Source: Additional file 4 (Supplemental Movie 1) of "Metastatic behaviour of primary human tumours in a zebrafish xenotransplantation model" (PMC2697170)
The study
The authors label mammalian tumour cells or pieces of human tumour with a fluorescent dye, implant them in zebrafish embryos, and follow the cells in the living, transparent fish by microscopy.

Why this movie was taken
It belongs to the first tests of the method, which used a well-known mouse cell line. EpRas cells are mouse mammary epithelial cells transformed with oncogenic Ras. Here they had been treated with TGF-β for 10 days, a treatment used to induce epithelial to mesenchymal transition, then labelled and injected into the yolk sac of 2-day-old embryos. The larva is filmed 3 days after injection, at 5 days old. Single panel: transmitted-light image of part of the larva with red fluorescence overlaid; red marks the injected cells (by the methods, CM-DiI dye). The text mentions a line with green blood vessels, Tg(fli1:eGFP), but no green is evident in the two frames seen, so the host line is unsure. A black arrow is drawn in the first frame. Stated rate 1 frame per minute; many file frames are repeats. No clock or scale bar is visible.

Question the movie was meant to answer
Where are the labelled cells in the larva, and what does each do over the time filmed?

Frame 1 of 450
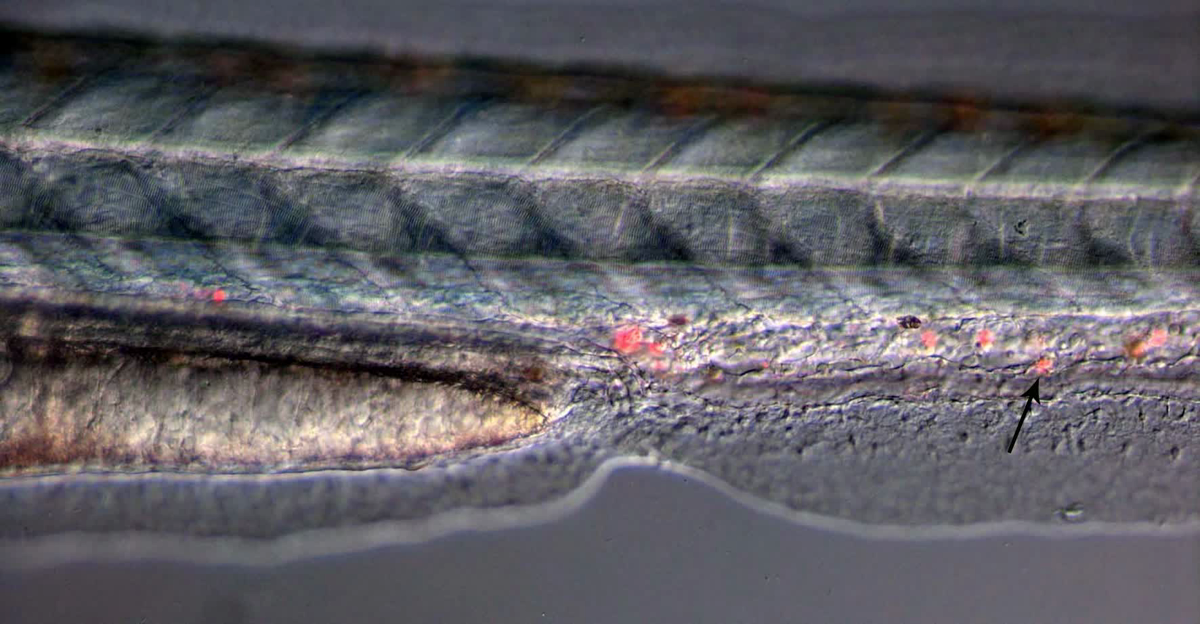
This is the trunk and anterior tail of a living 5-day-old larva, where Ras-transformed mouse mammary cells, pushed toward a mesenchymal state by TGF-β, are being tested for spread through a host body. Segmented muscle flanks the notochord; below the axis run the main artery and vein, and the tapering yolk extension and gut end near the vent. Behind it, the loose, granular ventral tail tissue is where the caudal vein plexus and blood-forming niche lie in zebrafish of this age. Blood leaves the heart down the aorta, turns in the tail and returns through these slow, branching veins.

CM-DiI-bearing cells have already left the main yolk sac, which lies outside this view. One sits above the gut, a cluster lies just behind the vent, and several are scattered along the ventral tail, including the arrowed one at the lower edge of this tissue. That distribution suits cells carried by blood and lodged in the venous bed, though active invasion, or leakage into circulation at injection, could also have contributed. Without visible vessel labelling, I can't tell whether they are inside vessels or outside. CM-DiI also persists in debris and in macrophages that engulf it, so rounded spots needn't all be intact tumour cells. Movement over time should separate stationary, crawling and flowing cells.

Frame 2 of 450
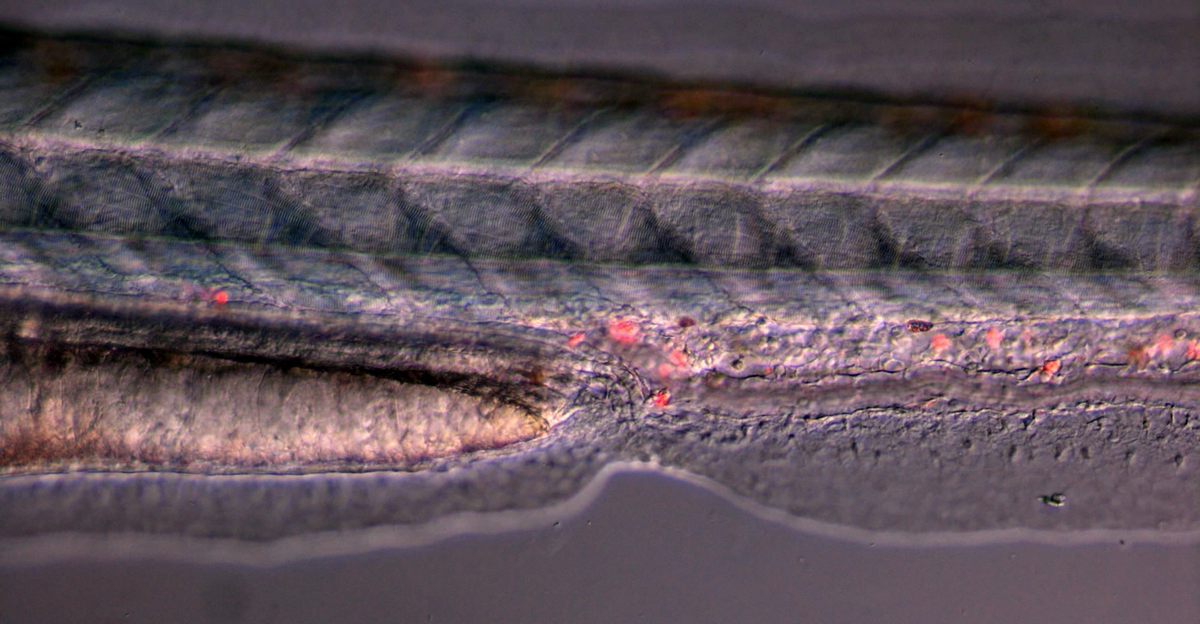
Most labelled cells in the tail are holding their places in the presumed venous and blood-forming tissue, as expected of lodged cells rather than cells carried freely by blood. The arrowed cell and its neighbours shift slightly together with a nearby pigment cell, so this is the larva's tissue moving, not crawling. The arrowed cell looks more compact and sharply outlined; it may have rounded up, but a change in focus could do the same.

The group behind the vent differs more. Its largest mass remains, but labelled spots now lie ahead of it, behind it and close to the hindgut outlet, and another has appeared farther along the tail. These could be cells that dispersed or arrived, or dye-laden macrophages moving through. However, the focal plane also seems to have changed, and the arrowed image may be a separate still, so neither migration nor speed can be concluded from this pair.

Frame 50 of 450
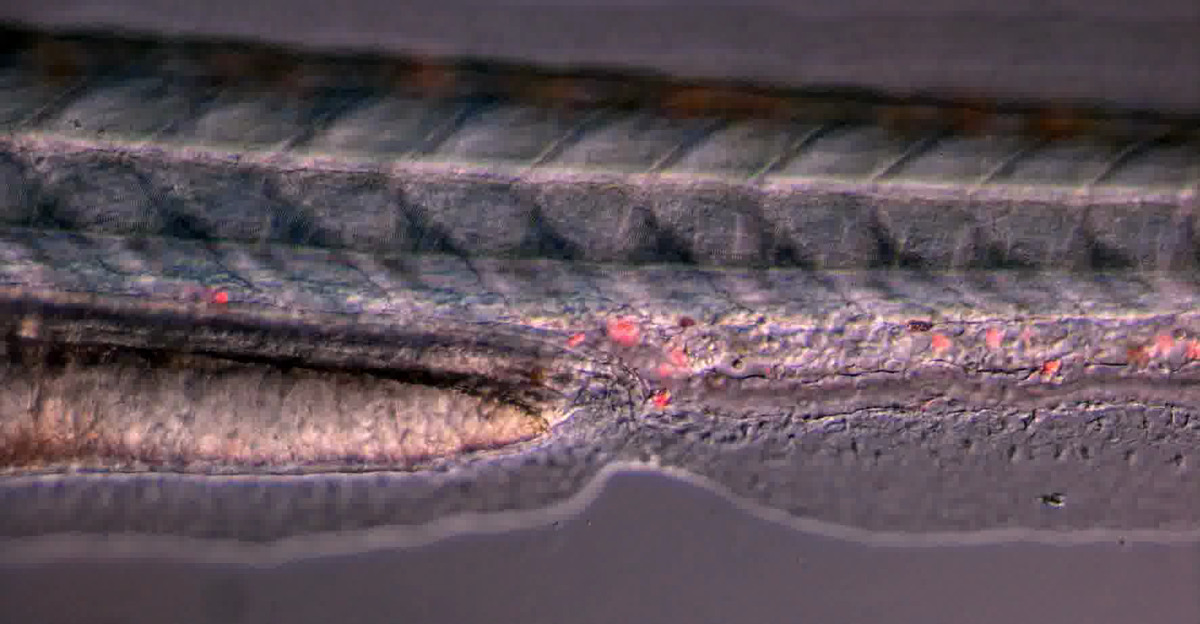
The labelled cells show no movement or change of shape over this interval. The cell above the gut, the group behind the vent and the scattered cells in the ventral tail all keep their exact positions and outlines. The host tissue is equally frozen, down to the grains of the presumed venous and blood-forming tissue, where passing blood cells would normally alter the fine pattern in a larva with active circulation. This is therefore most likely one recorded moment held across many file frames, with only compression softening the detail, so it can't show that the tumour cells are firmly lodged or non-motile.

The cell above the gut has a fainter patch of CM-DiI on its headward side. That could be a cell process, a neighbour out of focus or shed dye-bearing membrane, and only real elapsed time will separate these. The dispersal suggested earlier behind the vent gains no support here.

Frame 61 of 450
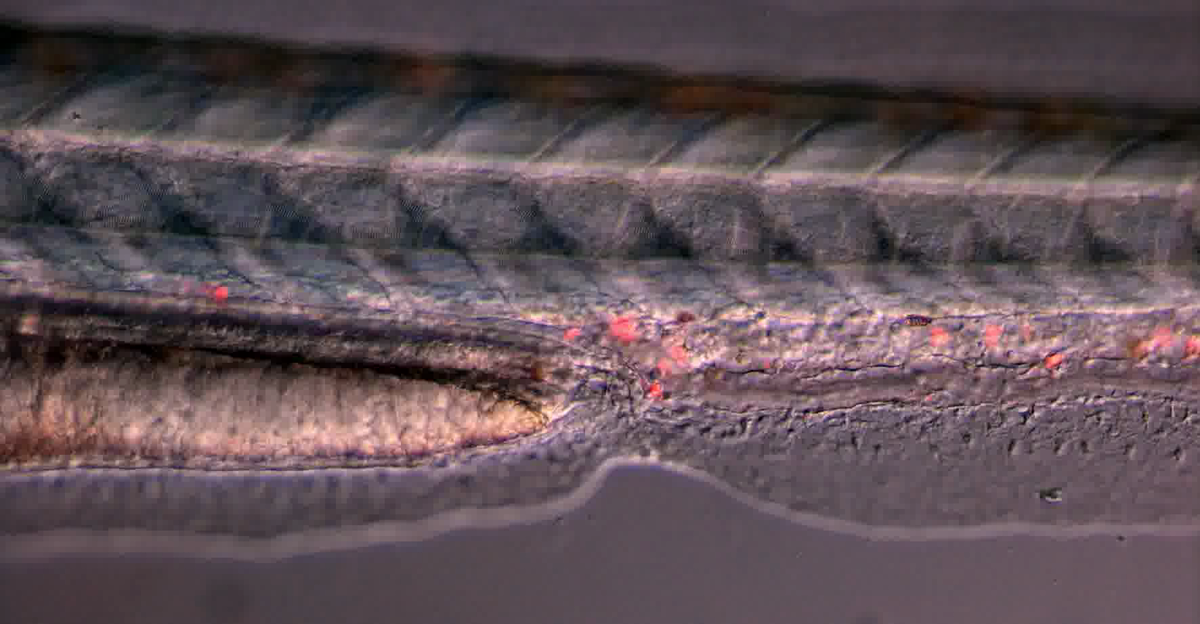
Real time has now passed, and most of the labelled cells are still holding their sites in the ventral tail. The fin fold, yolk extension, pigment cells and labelled cells shift slightly toward the back together, so most of this displacement is the larva's body settling or flexing, not tumour cell migration. The larger mass behind the vent and the scattered cells farther back keep their spacing, as lodged cells would; cells carried freely by blood would have been displaced or lost.

The lowest cell of the group near the hindgut outlet is the best candidate for independent movement: it sits slightly farther headward relative to its neighbours, and its outline is less compact. Short-range crawling by an EMT-primed cell could do this, but so could a dye-laden macrophage, or a small change in focus. The cell at the lower edge of the tail tissue also looks slightly reshaped, without clear travel. One step this small doesn't establish migration.

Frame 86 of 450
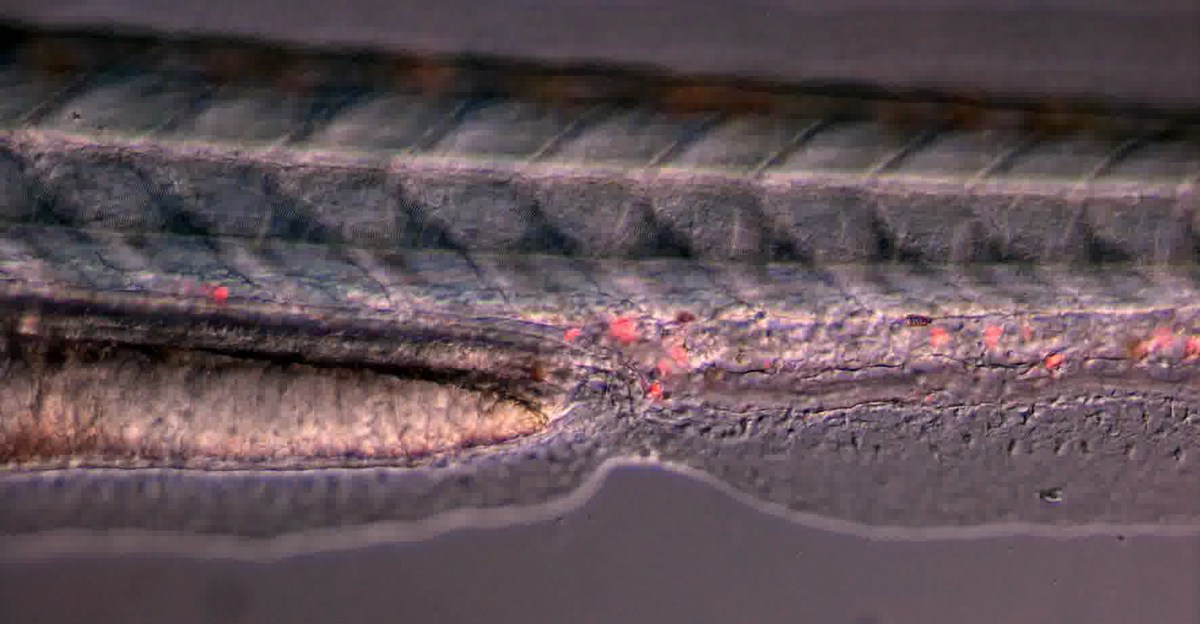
Neither the tumour cells nor the larva visibly changes here: every labelled cell, from the one above the gut to those scattered along the tail, keeps its position and outline, and so does the fine grain of the presumed venous and blood-forming tissue. This is most likely another single recorded moment held across many file frames, so the stillness says nothing about whether the cells are lodged or able to crawl. The possible headward shift of the lowest cell near the hindgut outlet is neither strengthened nor weakened.

The held image does show a few CM-DiI specks much smaller than the main labelled cells, lying among the ventral tail tissue behind the vent group. They are probably membrane fragments shed by injected cells or dye taken up by host phagocytes, although a cell mostly out of focus could look similar. They are a reason not to count every labelled spot as a disseminated tumour cell.

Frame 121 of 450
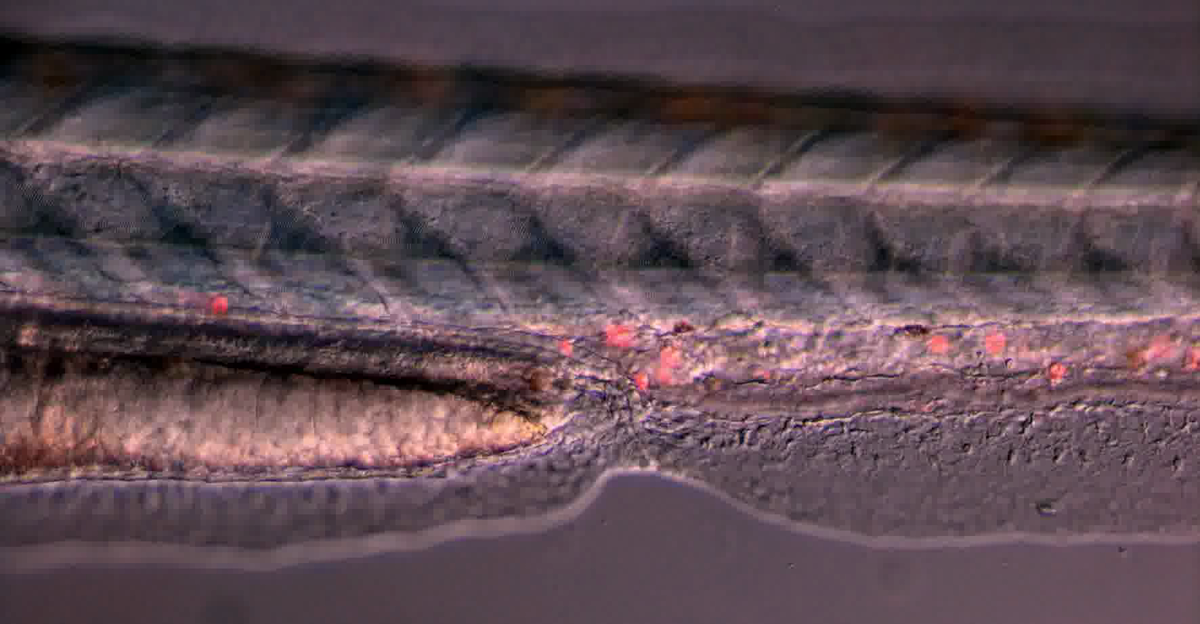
The lowest labelled cell near the hindgut outlet is now moving independently of the larva. Over two recorded steps it advances headward and toward the back, by about its own width relative to its neighbours. In the second step the fin fold, yolk extension, pigment cells and the cell above the gut all shift bellyward, yet this cell doesn't follow. Body flexing therefore can't explain its path, and the same headward tendency seen earlier makes a focus change less likely.

Short, stepwise progress suggests crawling through tissue or along a vessel wall rather than free transport in blood. That would suit a Ras-transformed cell made mesenchymal by TGF-β, probably driven by actin protrusion and contraction, but a dye-laden host macrophage could crawl the same way.

The main mass behind the vent and the scattered tail cells largely move with the tissue, so motility looks uneven. The formerly arrowed cell has become blockier, and the mass's lower part changes outline, without clear travel by either.

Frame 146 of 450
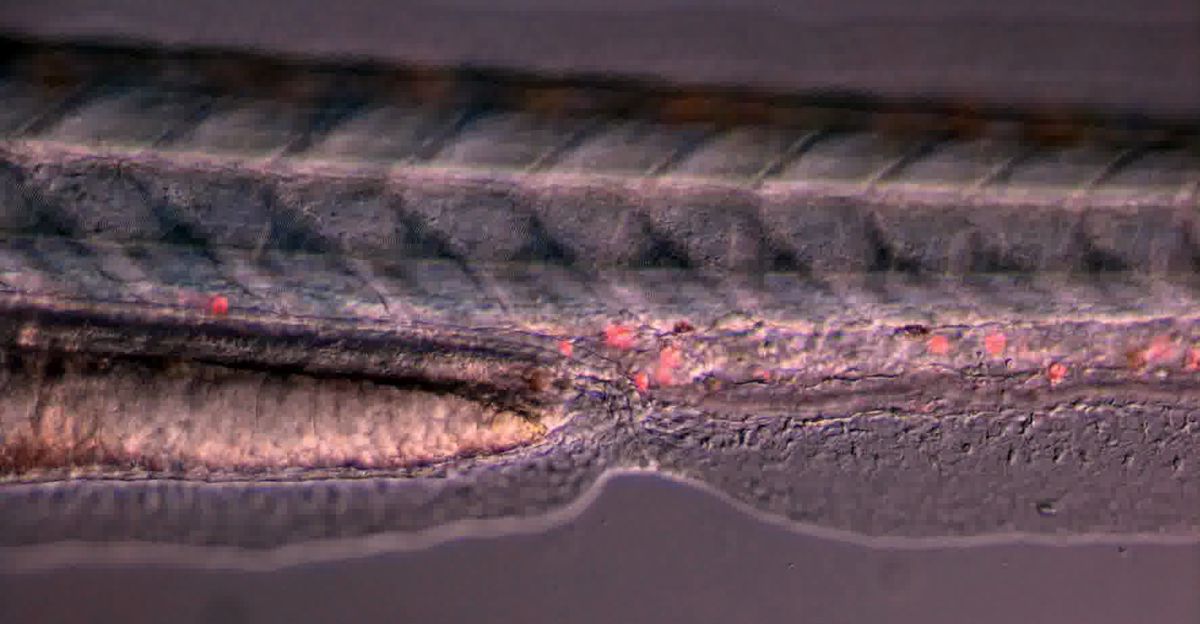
Neither the larva nor its labelled cells visibly change over this interval. The cell near the hindgut outlet that had been advancing headward now keeps its exact place and outline, but so do its neighbours, the pigment cells, the fin fold and the fine grain of the ventral tail tissue. Everything stopping together points to one recorded moment being held again, so this is not evidence that the cell has paused, lost its protrusions or attached firmly. Its earlier crawl is neither strengthened nor weakened.

The latest recorded moments have come at equal spacing in the file (61, 91 and 121), so the cell's successive steps can be compared with each other: its second step was about twice its first. Absolute speed stays uncertain, because the stated one frame per minute could apply either to recorded moments or to file frames, which differ thirty-fold. What would separate a persistently crawling cell from one that only shifted briefly is whether it keeps the same heading at the next real step.

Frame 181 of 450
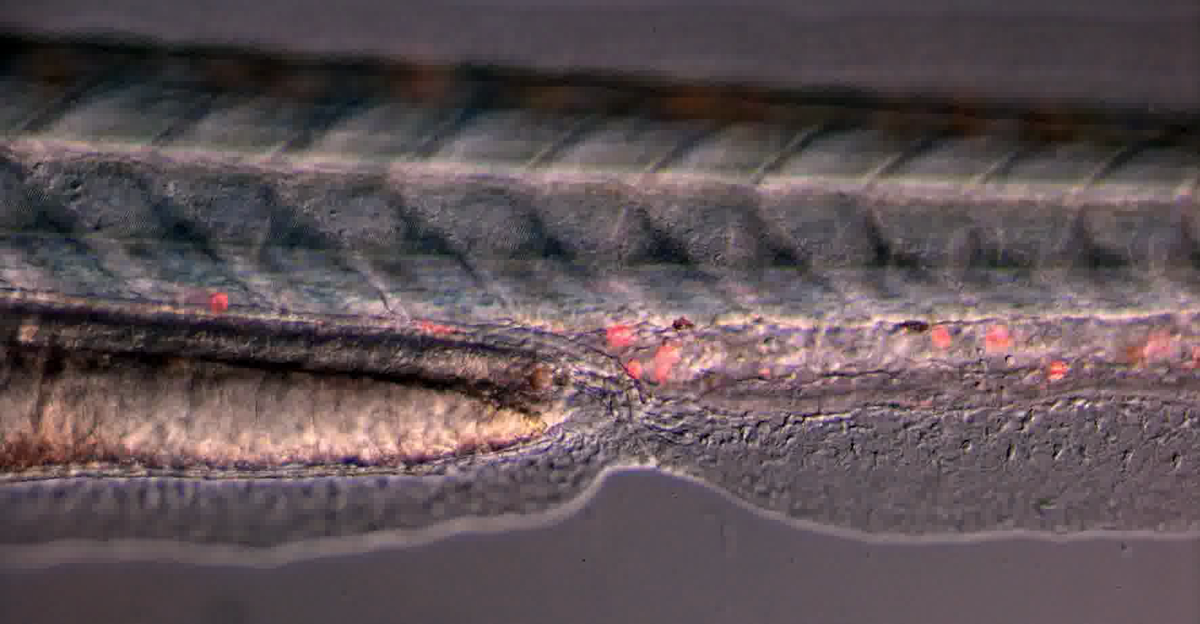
The foremost labelled cell of the vent group now appears to be moving headward along the upper side of the gut, and it has changed shape. It first edges headward by about its own width while compact. At the next real step its place is empty, and a thin CM-DiI streak lies several cell widths ahead, stretched along the gut's upper margin. The larva barely shifts, so body flexing can't explain this.

The two are probably one cell squeezing along a narrow path, though the jump leaves the link unwitnessed. Venous blood also returns headward just above the gut, so flow may have pushed a cell crawling or rolling along a vessel wall; I can't see whether it is inside one. A dye-laden macrophage remains possible. A long jump makes purely slow crawling less certain than I suggested.

The lowest cell near the hindgut outlet also shifts slightly headward and toward the back, while the main mass and scattered tail cells largely hold their places.

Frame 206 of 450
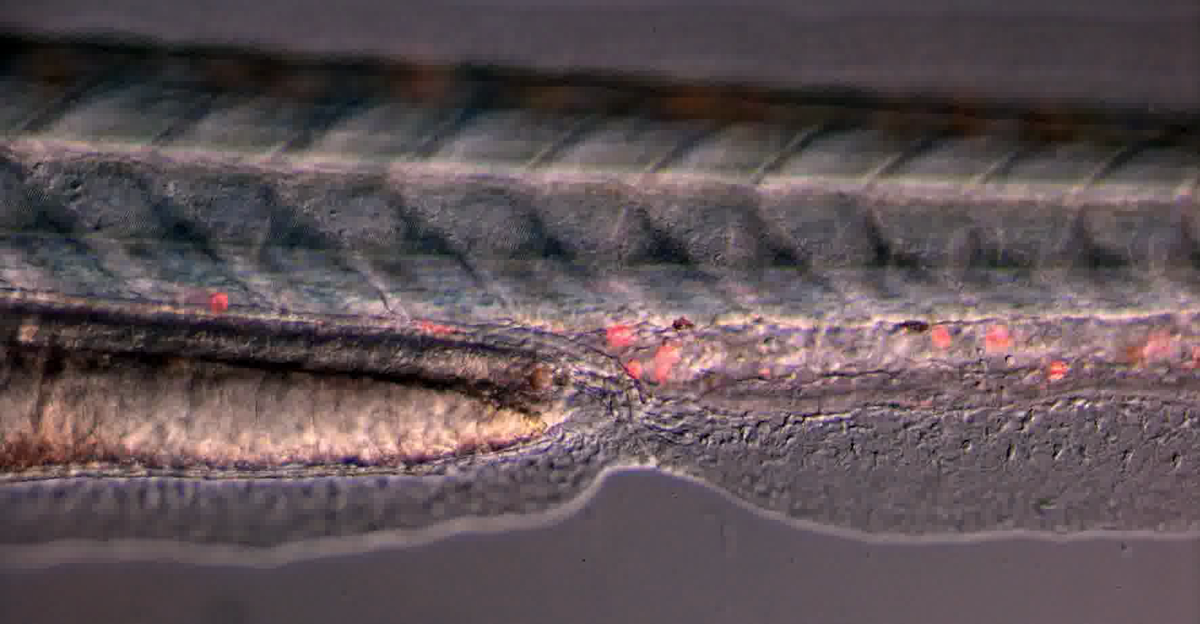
Neither the larva nor its labelled cells visibly change over this interval. The thin CM-DiI streak on the gut's upper margin, the group behind the vent and the scattered tail cells keep their exact places and outlines, and so does the fine grain of the host tissue. This is most likely another recorded moment held, so it doesn't show that the streak has stopped or attached, and its link to the missing foremost cell remains unwitnessed.

No convincing trail of dye joins the streak to the vent group. The faint tint between them lies on bright tissue beneath the muscle and was already there before the foremost cell left, varying with the overall tint of the picture. The same holds for the faint tint above the group, so neither is good evidence of shed membrane or of another cell at a different depth. If one cell made the jump, it left no detectable dye-bearing membrane behind. The streak's position at the next real step should be more telling.

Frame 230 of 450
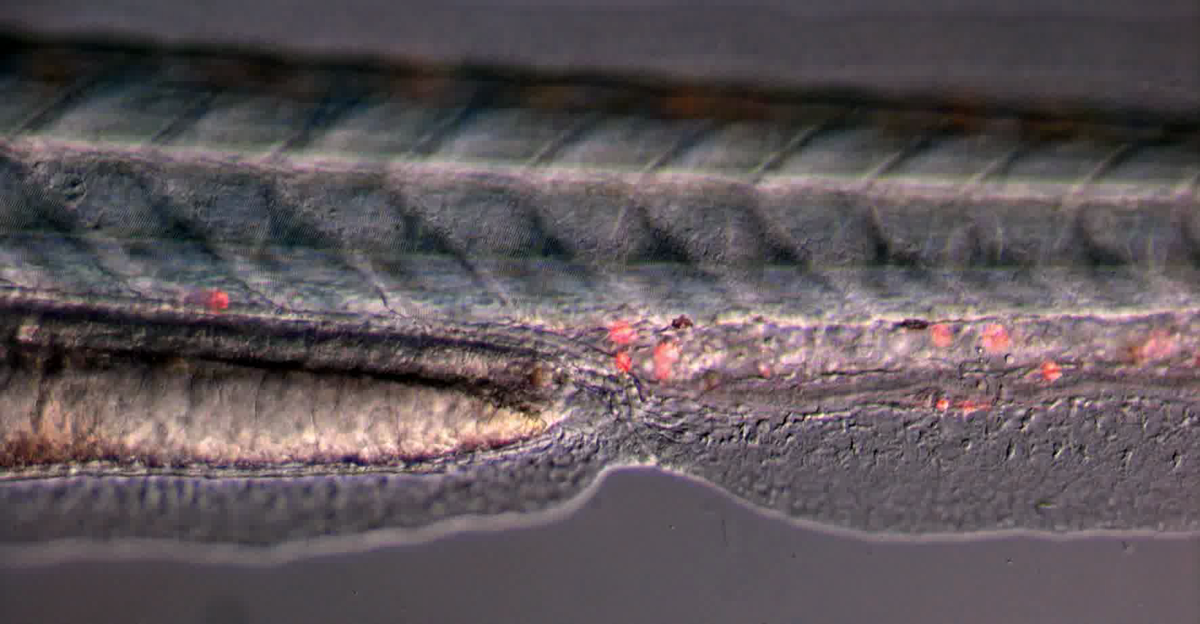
The CM-DiI streak beside the gut was a transient occupant, not a firmly lodged cell: at the first new recorded moment it is gone, while the gut margin and nearby pigment stay sharp. Venous flow could have swept it headward after a brief hold on a vessel wall, though no labelled cell reappears farther along. Slipping out of focus, or dispersal of dye-bearing fragments, would also fit.

In the same step, a bright spot and a thin streak light up along the lower margin of the ventral tail tissue. A faint labelled fleck had lain almost at this site since the first frames, so they may be a resident cell coming into focus or spreading along the margin, rather than new arrivals. Cells brought in by blood and caught along the caudal vein would also fit. The vanished gut-side streak was already far downstream of this site in the venous return, so it is unlikely to be their source.

The lowest cell near the hindgut outlet again advances headward and toward the back, by rather more than half its width, against a nearly still larva. This repeated heading strengthens the case for crawling, by a tumour cell or a dye-laden macrophage. The formerly arrowed cell becomes more pointed, with a slight headward shift.

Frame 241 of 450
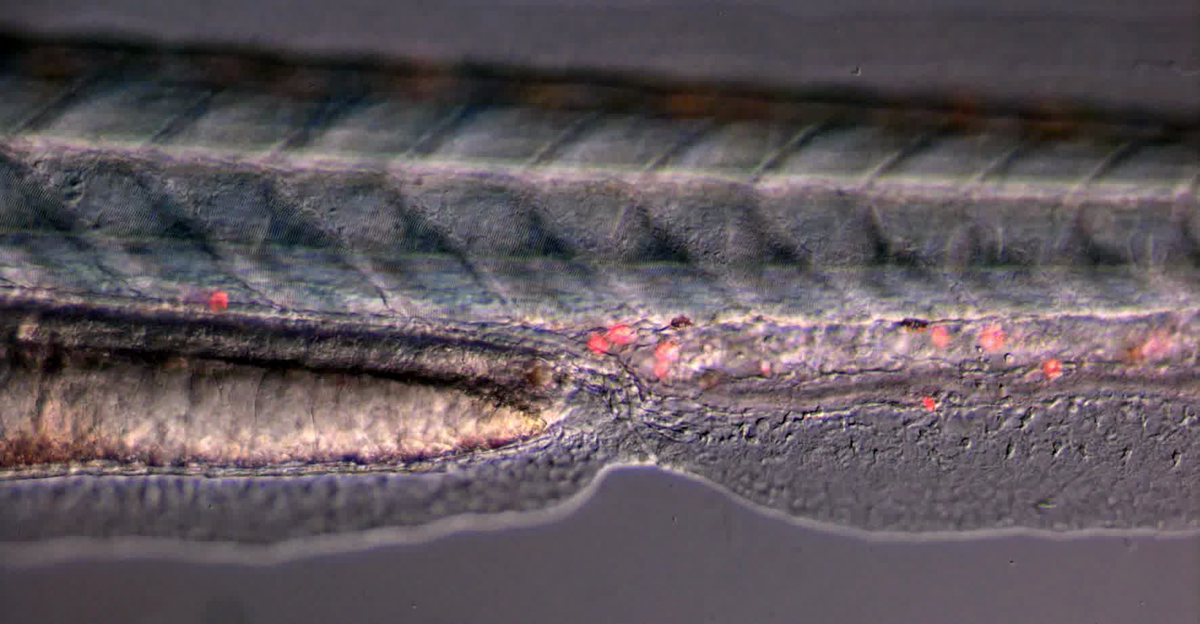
The lowest cell of the vent group makes its longest advance yet, again headward and toward the back. Its former site is empty, and a compact labelled cell now lies just headward of its upper neighbour, more than a cell width away, while the gut and muscle barely move. The two could instead have shifted in file, the lower replacing the upper. Either way, the cell's successive positions lie along the dark curved boundary that rises from the hindgut outlet toward the gut's upper side. That suggests crawling guided by this surface, perhaps helped by venous flow if it is a vein wall, though a dye-laden macrophage would also fit.

The spot and streak along the lower margin of the tail tissue weren't firmly caught, so their persistence noted earlier probably reflected a held image. One compact spot remains, slightly headward; the streak has either rounded up, merged with it, left or gone out of focus.

The cell above the gut stays put and keeps its faint headward patch, as does the main vent mass its place. Large displacement remains confined to a few cells.

